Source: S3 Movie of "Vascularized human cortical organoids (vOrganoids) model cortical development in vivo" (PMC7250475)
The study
The authors grow cortical organoids from human pluripotent stem cells (H9 embryonic stem cells for most experiments) mixed with human umbilical vein endothelial cells (HUVECs), calling them vOrganoids. They compare them with organoids grown without HUVECs and also implant organoids into the brains of mice.

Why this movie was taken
It belongs to the transplantation part. Sixty-day-old vOrganoids were placed in a cavity made in the S1 cortex of immunodeficient NOD-SCID mice (8 weeks old). Later, fluorescent dextran was injected into the tail vein and the graft was imaged live by two-photon microscopy under light isoflurane, at about 37°C. Dextran is a tracer put into the host's bloodstream; the results text says Alexa Fluor 594-dextran, the methods say FITC-dextran. Single greyscale panel, 158 frames, 512 by 512 pixels. Time after implantation, frame interval and scale are not given for this movie; no clock or scale bar is visible in the first and last frames.

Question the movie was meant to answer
Does tracer injected into the host's circulation appear in the graft, and if so, where, and does the signal show any movement over time?

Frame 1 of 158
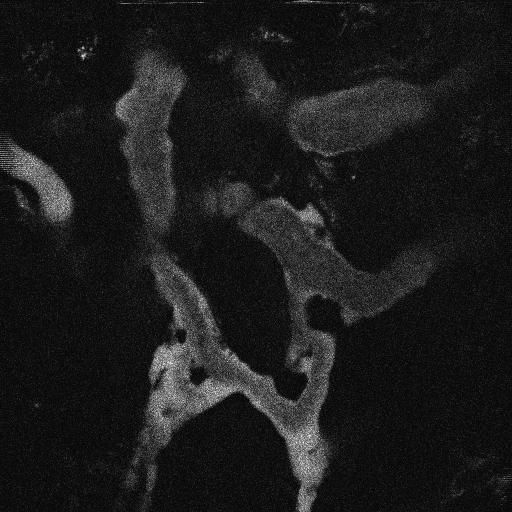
The graft is a human cortical organoid, grown with HUVECs and placed in a cavity in mouse S1 cortex, where its neural cells depend on the host for oxygen and glucose once they lie beyond diffusion range. Supply requires a continuous lumen joined to the mouse circulation. Dextran from the tail vein tests this: it travels in plasma, is normally held in by intact endothelium and is largely excluded from red cells, so passing blood cells should appear as moving shadows.

Tracer has already reached this field and fills wide, irregular channels that branch and rejoin around unlabelled tissue. Their sharp borders and the dark surroundings argue against gross leakage, though slow leak cannot be excluded. The calibre swings and loops look more like immature or remodelling vessels than an orderly capillary bed. Small dark islands inside the network could be tissue pillars between lumens or cells stuck to the wall. The dimmer wide trunks probably carry more red cells, while the brighter pockets and edges may be plasma-rich, slower zones; depth could also contribute.

Dextran marks lumen, so it cannot tell human from mouse endothelium, nor show where graft meets host. Filling shows access to the circulation; whether blood is flowing now needs later frames.

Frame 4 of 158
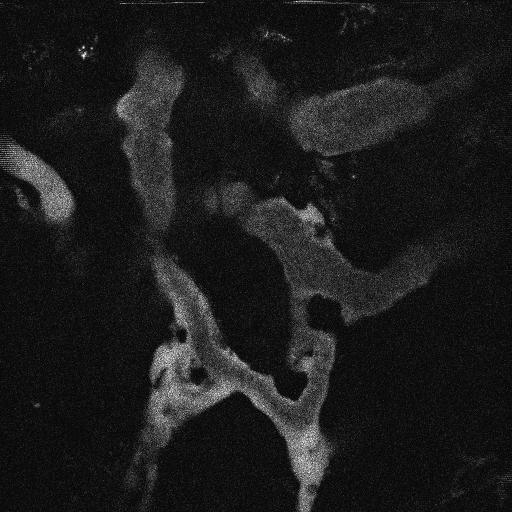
Blood in the lower network is moving, probably as a stream rich in red cells with plasma along its sides. The dim core through the diagonal channel changes width and shape from frame to frame while the walls stay essentially put: it spreads broadly at the junction, then narrows between brighter margins. A brief shift of the whole field, probably from breathing or pulsation, cannot explain this rearrangement inside the lumen. Red cells that exclude dextran and gather toward the centre, as in other small vessels, would produce this pattern.

The bright side pocket is probably a slower, plasma-rich zone. A dim curved streak enters between the fixed dark island and the lower wall and then curls up the island's pocket side, so some red cells leave the main stream at the junction and pass around the island. The island itself stays fixed, which favours a tissue pillar or attached cell over a passing one.

Three intervals are too few to read direction or speed in the main core. The wide upper trunks look evenly dim, yet their signal already flickers in patches more than in the steadier bright vessels, which suggests moving red cells there too.

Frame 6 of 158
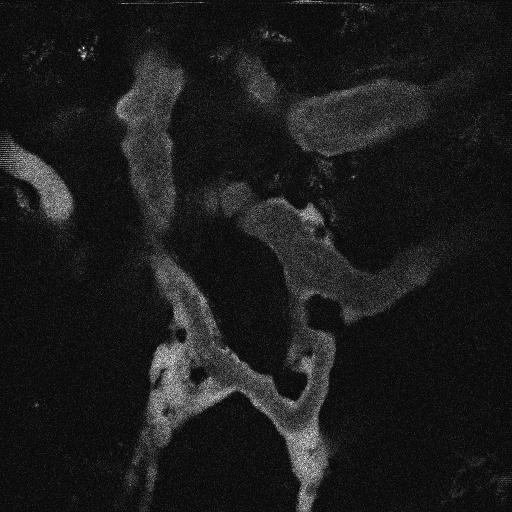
Red cells probably keep moving along one preferred route, while two side regions receive mostly plasma. The dim core occupies the diagonal channel, the junction, the bend and the limb leading up to the wide trunk. It narrows between bright margins, then broadens again at the junction, while the walls and dark islands hold their places.

The side pocket and the stem below the bend stay bright. Both open onto the red-cell stream, so they are probably branches with weaker flow: in microchannel networks red cells generally enter the faster branch and leave the slower one relatively plasma-rich (PMC7571285). Red cells reach the pocket only as a short dim patch that travels from the junction side to beneath its island and is followed by a bright wedge of plasma. Blood here therefore moves around the island in a definite sense, from the junction inward, and does not merely slosh at the opening.

The continuous dim path suggests that the diagonal channel and the wide trunk are connected in one circuit. The direction of the main core remains unreadable over so few frames.

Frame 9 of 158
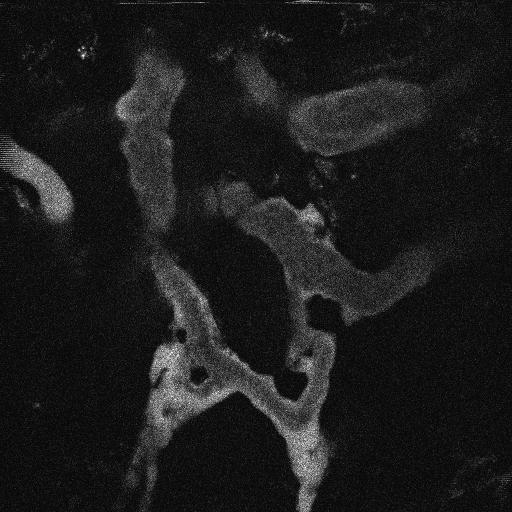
The red-cell-rich stream swings wider at the junction and pushes plasma back from the pocket's mouth. The bright wedge beside the dark island gives way to dim blood, which still fills most of the gap three frames later, leaving a plasma band along the lower wall and a thin bright rim under the island. The rest of the pocket and the stem below the bend stay bright, so the main red-cell route persists while its boundary with the plasma-rich side region moves.

Small changes in pressure or red-cell supply probably shift that boundary. The core in the diagonal channel also varies, narrowing toward one wall and then widening, consistent with uneven delivery of red cells. The rim may be plasma sheltered by the fixed island, as expected around a pillar or attached cell.

Red cells can thus occupy the space beneath the island for several frames, but as a succession and not a stationary pool: dim and bright patches keep passing from the junction side, under the island and toward its pocket side. The main core moves too far between frames to follow yet.

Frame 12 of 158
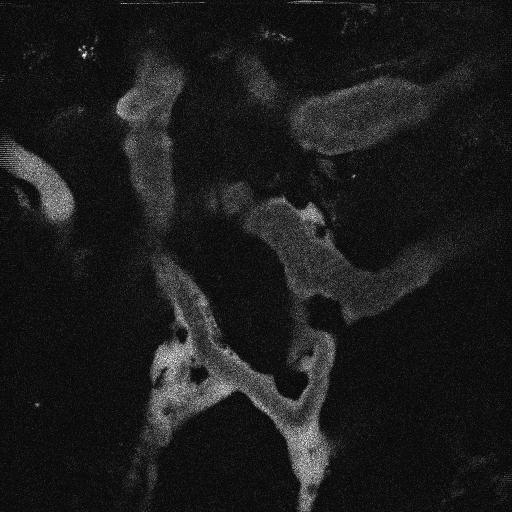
The red-cell stream withdraws from the pocket's mouth and plasma takes over again, so the boundary seen moving outward in the last interval is reversible. The dim blood around the fixed island clears from the junction side first: plasma fills the gap between island and stream while a hooked tail still lies beneath the island and along its pocket side. That order fits red cells being carried onward around the island, with plasma following them in, so the tail is probably the end of a moving batch, not blood trapped in the island's lee.

The diagonal channel now carries a narrow dim core between bright margins, which continues through the junction and around the bend. Fewer red cells arriving, or a shift in pressure between branches, could both narrow the stream; the tracer cannot separate them.

Taken over the frames so far, the light and dark pattern in the core shifts from the bend, through the junction and up the diagonal channel. The path around the island runs the same way, so the stream probably splits at the island and part of it takes the longer way round. An eddy driven by this stream should turn in the opposite sense on the pocket side.

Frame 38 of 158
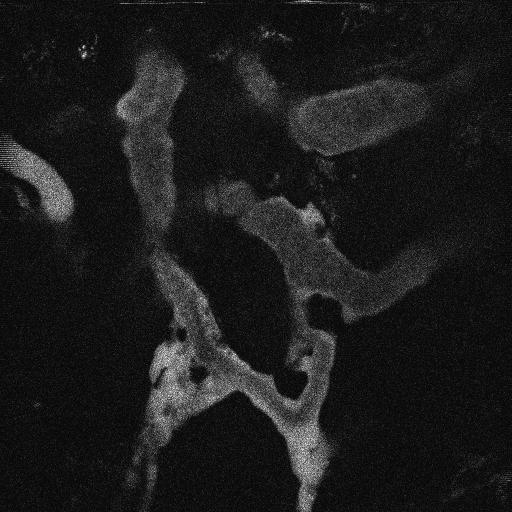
A brief local jam, probably of red cells, interrupts the path around the pocket's island and then clears. From about frame 18 to 26 separate dark bodies become visible strung beneath the island and along its pocket side. They creep at roughly a quarter of the usual rate, and several gather near the narrow place where this path meets the diagonal channel. Plasma meanwhile fills the junction side of the island. By frame 27 the dark bodies have gone and dim blood soon sweeps around the island again, heavily in frames 31–33, before plasma largely reclaims the space.

The main core kept moving from the bend, through the junction and up the diagonal channel during the slow spell, so the slowing was confined to the side path. Cells catching at its outlet would explain this; a fall in the pressure difference across the island would too. The path behaves as a loop that leaves the stream and rejoins it around a fixed pillar or attached cell.

The unlabelled tissue stays dark and sharply bordered, so dextran shows no obvious build-up outside the lumen. Small shifts of the field recur about every ten frames, probably from breathing, and do not indicate dilation. The stem below the bend remains plasma-rich with almost no flicker, so few red cells enter it.

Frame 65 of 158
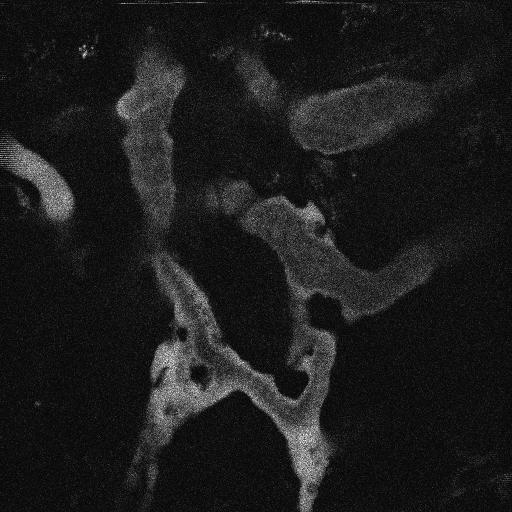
A small dark body on the inner wall of the vessel, where the diagonal channel meets the junction, comes away: it had held one position since the first frame, disappears between frames 50 and 52, and plasma occupies its place for the rest of the interval. The change comes between two of the recurring field shifts and its surroundings do not change, so it was probably an attached cell or clump, perhaps a leukocyte or platelets, released into the flow. Loss from the focal plane is less likely.

The circuit otherwise remains perfused in the same state. The main core still runs from the bend through the junction and up the diagonal channel, and batches of red cells still leave it to pass under the fixed island, turn up its pocket side and head back toward the diagonal channel. They now cover about 35–50 degrees around the island per frame, so the earlier jam has not returned. Each hooked tail is the end of such a batch.

A small dim body deeper in the pocket, present since the first frame, keeps its place; it is probably an attached cell or a narrow tissue pillar. Patchy flicker in the wide trunks shows that their blood moves as well, though its direction cannot be followed. The tissue around the vessels remains dark.

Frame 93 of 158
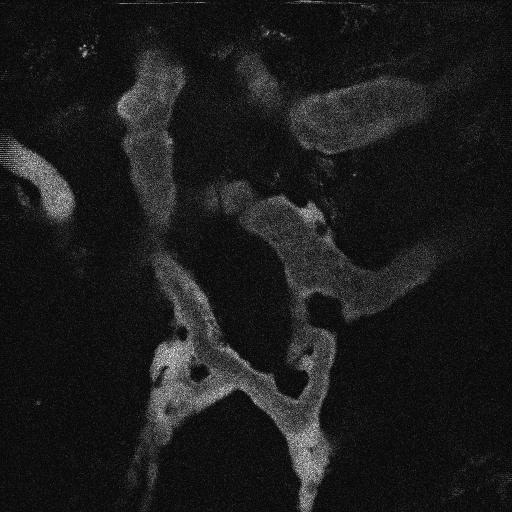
The graft's vessels are still perfused along the same route. The red-cell core continues from the bend, through the junction and up the diagonal channel, and the stem below the bend stays plasma-rich. Red cells keep taking the side path around the pocket's island: a dim patch forms on the junction side, passes beneath the island, appears on its pocket side and then above it, usually within three or four frames. Clear examples run through frames 68–72 and 86–89, each followed by plasma.

Dim bands that seem to reach toward the deeper pocket belong to these passing batches, which then turn up toward the diagonal channel. Fluctuation falls off steeply away from the island and is close to the noise level in the deeper pocket, so few red cells travel further in. The pocket therefore combines a short loop that rejoins the main stream with a quiet, plasma-filled recess; slow plasma flow onward cannot be excluded.

The small body deeper in the pocket has not moved, so firm attachment or a pillar remains likelier than a passing cell. Channel outlines closely match the previous state and the surrounding tissue stays dark, so neither remodeling nor gross leakage is evident. The wide trunks flicker, but their flow direction cannot be read.

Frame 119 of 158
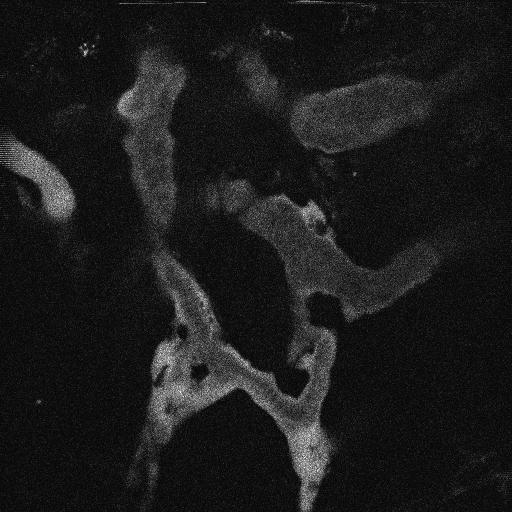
Red cells continue to leave the main stream at the junction, pass beneath the pocket's fixed island and turn up its far side to rejoin the diagonal channel. Batches follow one another closely: one is on the junction side in frame 99, beneath the island by 101 and on its pocket side by 102–103, and a dim band in frame 104 has moved on a frame later. The sense of travel matches that of the main core, which still runs from the bend up the diagonal channel. This favours a stream divided by an obstacle and reunited beyond it, and argues against a recirculating eddy.

At frame 119 itself the blood above the island is dim as well. This lies where the side path rejoins the channel, so it is probably red cells leaving the loop or a momentary widening of the core, not a second entrance to the pocket. The deeper pocket still shows little fluctuation, so the dim bands stretching toward it do not demonstrate flow into the limb beyond.

The left upper trunk keeps the brighter bulge it has had since the first frame, set off from a dimmer core, probably a slower, plasma-rich recess. The trunks flicker as moving blood would. The stem below the bend stays plasma-rich, the deeper pocket's small body stays put, and the tissue remains dark.

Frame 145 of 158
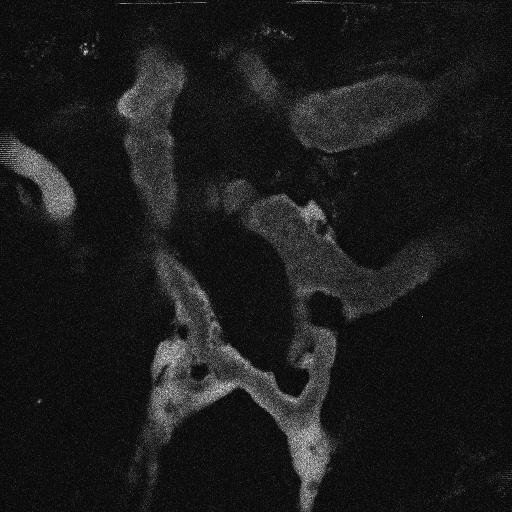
The graft's vessels hold the same perfused state, with red cells moving from the bend through the junction and up the diagonal channel and plasma dominating the deeper pocket and the stem below the bend. The dim blood above the island cleared within a frame or so, and the diagonal channel again carries a narrower dim core between brighter plasma margins. Beneath the island, dim hooks and bands keep passing from the junction side to the pocket side and up toward the channel, at about 45–55 degrees per frame, with another hook now present. Uneven red-cell delivery to this loop probably sets their spacing.

The left upper trunk's bulge stays brighter than its core with no lasting change in size, which fits a slower, plasma-rich recess. Small dark spots, seen along the diagonal channel's inner wall since early in the movie, stand out more clearly now. Attached cells are a reasonable reading for at least some, because one such body earlier came away abruptly; wall folds could account for others, and slow drift of the focal plane may make them sharper.

Channel outlines persist apart from slight drift, and the surrounding tissue stays dark, so neither remodeling nor gross leakage is evident. The wide trunks contain moving blood, but its direction is not readable.

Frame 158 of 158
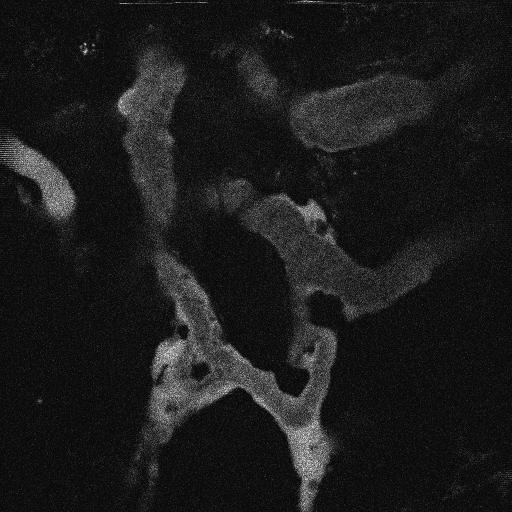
Red cells are still being delivered around the pocket's island as the recording ends. The dim core fans out at the junction, and dim blood occupies more of the space beside and beneath the island, leaving plasma mainly along the lower wall and deeper in the pocket. Movement keeps its sense to the last frames: up the diagonal channel from the bend in the main stream, and under the island then up its pocket side in the loop that rejoins it. The stem below the bend stays plasma-rich, consistent with weaker red-cell entry there.

The left upper trunk's bulge flickers from frame to frame, and its bright rim looks thinner in the final frame, but its average signal has not changed, so no lasting retreat of plasma is shown. The trunks' flicker indicates moving blood of unknown direction.

Across the movie, shifting tracer patterns inside stable walls show that the network holds moving blood connected to the mouse circulation, with no visible gross leak or remodeling. Blood around the island has become somewhat dimmer on average, which could mean more red cells taking this path or a slow focal drift. Dextran cannot show whether the endothelium is human or mouse, or whether oxygen reaches the neural cells. Onward flow of plasma from the deeper pocket remains unresolved.

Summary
Dextran in the mouse's plasma fills wide, branching lumens from frame 1, so filling itself was not recorded. Red cells exclude the tracer, and their shadows reveal moving blood. Throughout, a red-cell-rich core runs from the bend through the junction and up the diagonal channel, its pattern shifting about 50–70 pixels per frame. At the side pocket, part of this stream passes under a fixed island, turns up its far side and rejoins the channel, usually at about 40–50 degrees around the island per frame. This is a divided stream, not an eddy. Around frames 18–26 the side path slowed about fourfold while individual dark bodies gathered near its outlet, then cleared by frame 27; the main core kept moving. Between frames 50 and 52 a small dark body left the inner wall, where it had been fixed since frame 1. The deeper pocket and the stem below the bend stay plasma-rich and almost steady. Uneven red-cell delivery or branch pressure probably drives the fluctuations. Walls hold their places apart from slow drift of a few pixels, and the tissue stays dark, so no remodeling or gross leakage is evident. Slight apparent narrowing of some channels could be focal drift. Without a frame interval or scale, speeds cannot be put in physical units.

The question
The movie answers mostly yes. Tracer is present in branching lumens in every frame, which shows access to the host's circulation, provided the field lies inside the graft as the authors targeted; no graft border or human marker is visible. Movement is clear and directed: tracer-free blood travels from the bend up the diagonal channel and, in parallel, around the pocket's island, in every part of the movie. The wide trunks also flicker beyond the noise seen in the steadier vessels, so their blood moves, but its direction cannot be followed. Tracer remains inside the lumens. Physical speed, tracer arrival, slow plasma flow beyond the deeper pocket and the human or mouse origin of the endothelium are not resolved.

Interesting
1. The deeper pocket and lower stem stay plasma-rich beside a red-cell-rich route. Red cells generally favour the faster branch at forks in microchannel networks (PMC7571285), so tissue there may have tracer access but less oxygen. The pattern is clear; the cause is moderately likely. Labelled red cells, fast line scans and an oxygen probe could test it.

2. Blood divides around a fixed island and reunites, and this loop briefly jammed. The island could be a tissue pillar splitting the vessel (intussusceptive growth), an ordinary gap between branches or an attached cell. Division of flow is well supported; pillar identity is a guess, and work on zebrafish vessels advises three-dimensional time-lapse evidence before calling intussusception (PMC10706262). Z-stacks, species-specific endothelial markers and imaging over days would separate these.

3. Small dark bodies sit in the pocket and along the vessel's inner wall from the start, and one vanished abruptly at frames 50–52. That one was probably an attached cell or platelet clump; others may be wall folds. NOD/SCID mice retain innate phagocytes (PMC2914061), so leukocytes are possible. Confidence in identity is low. In vivo Ly6G, CD11b and platelet labelling would test this.

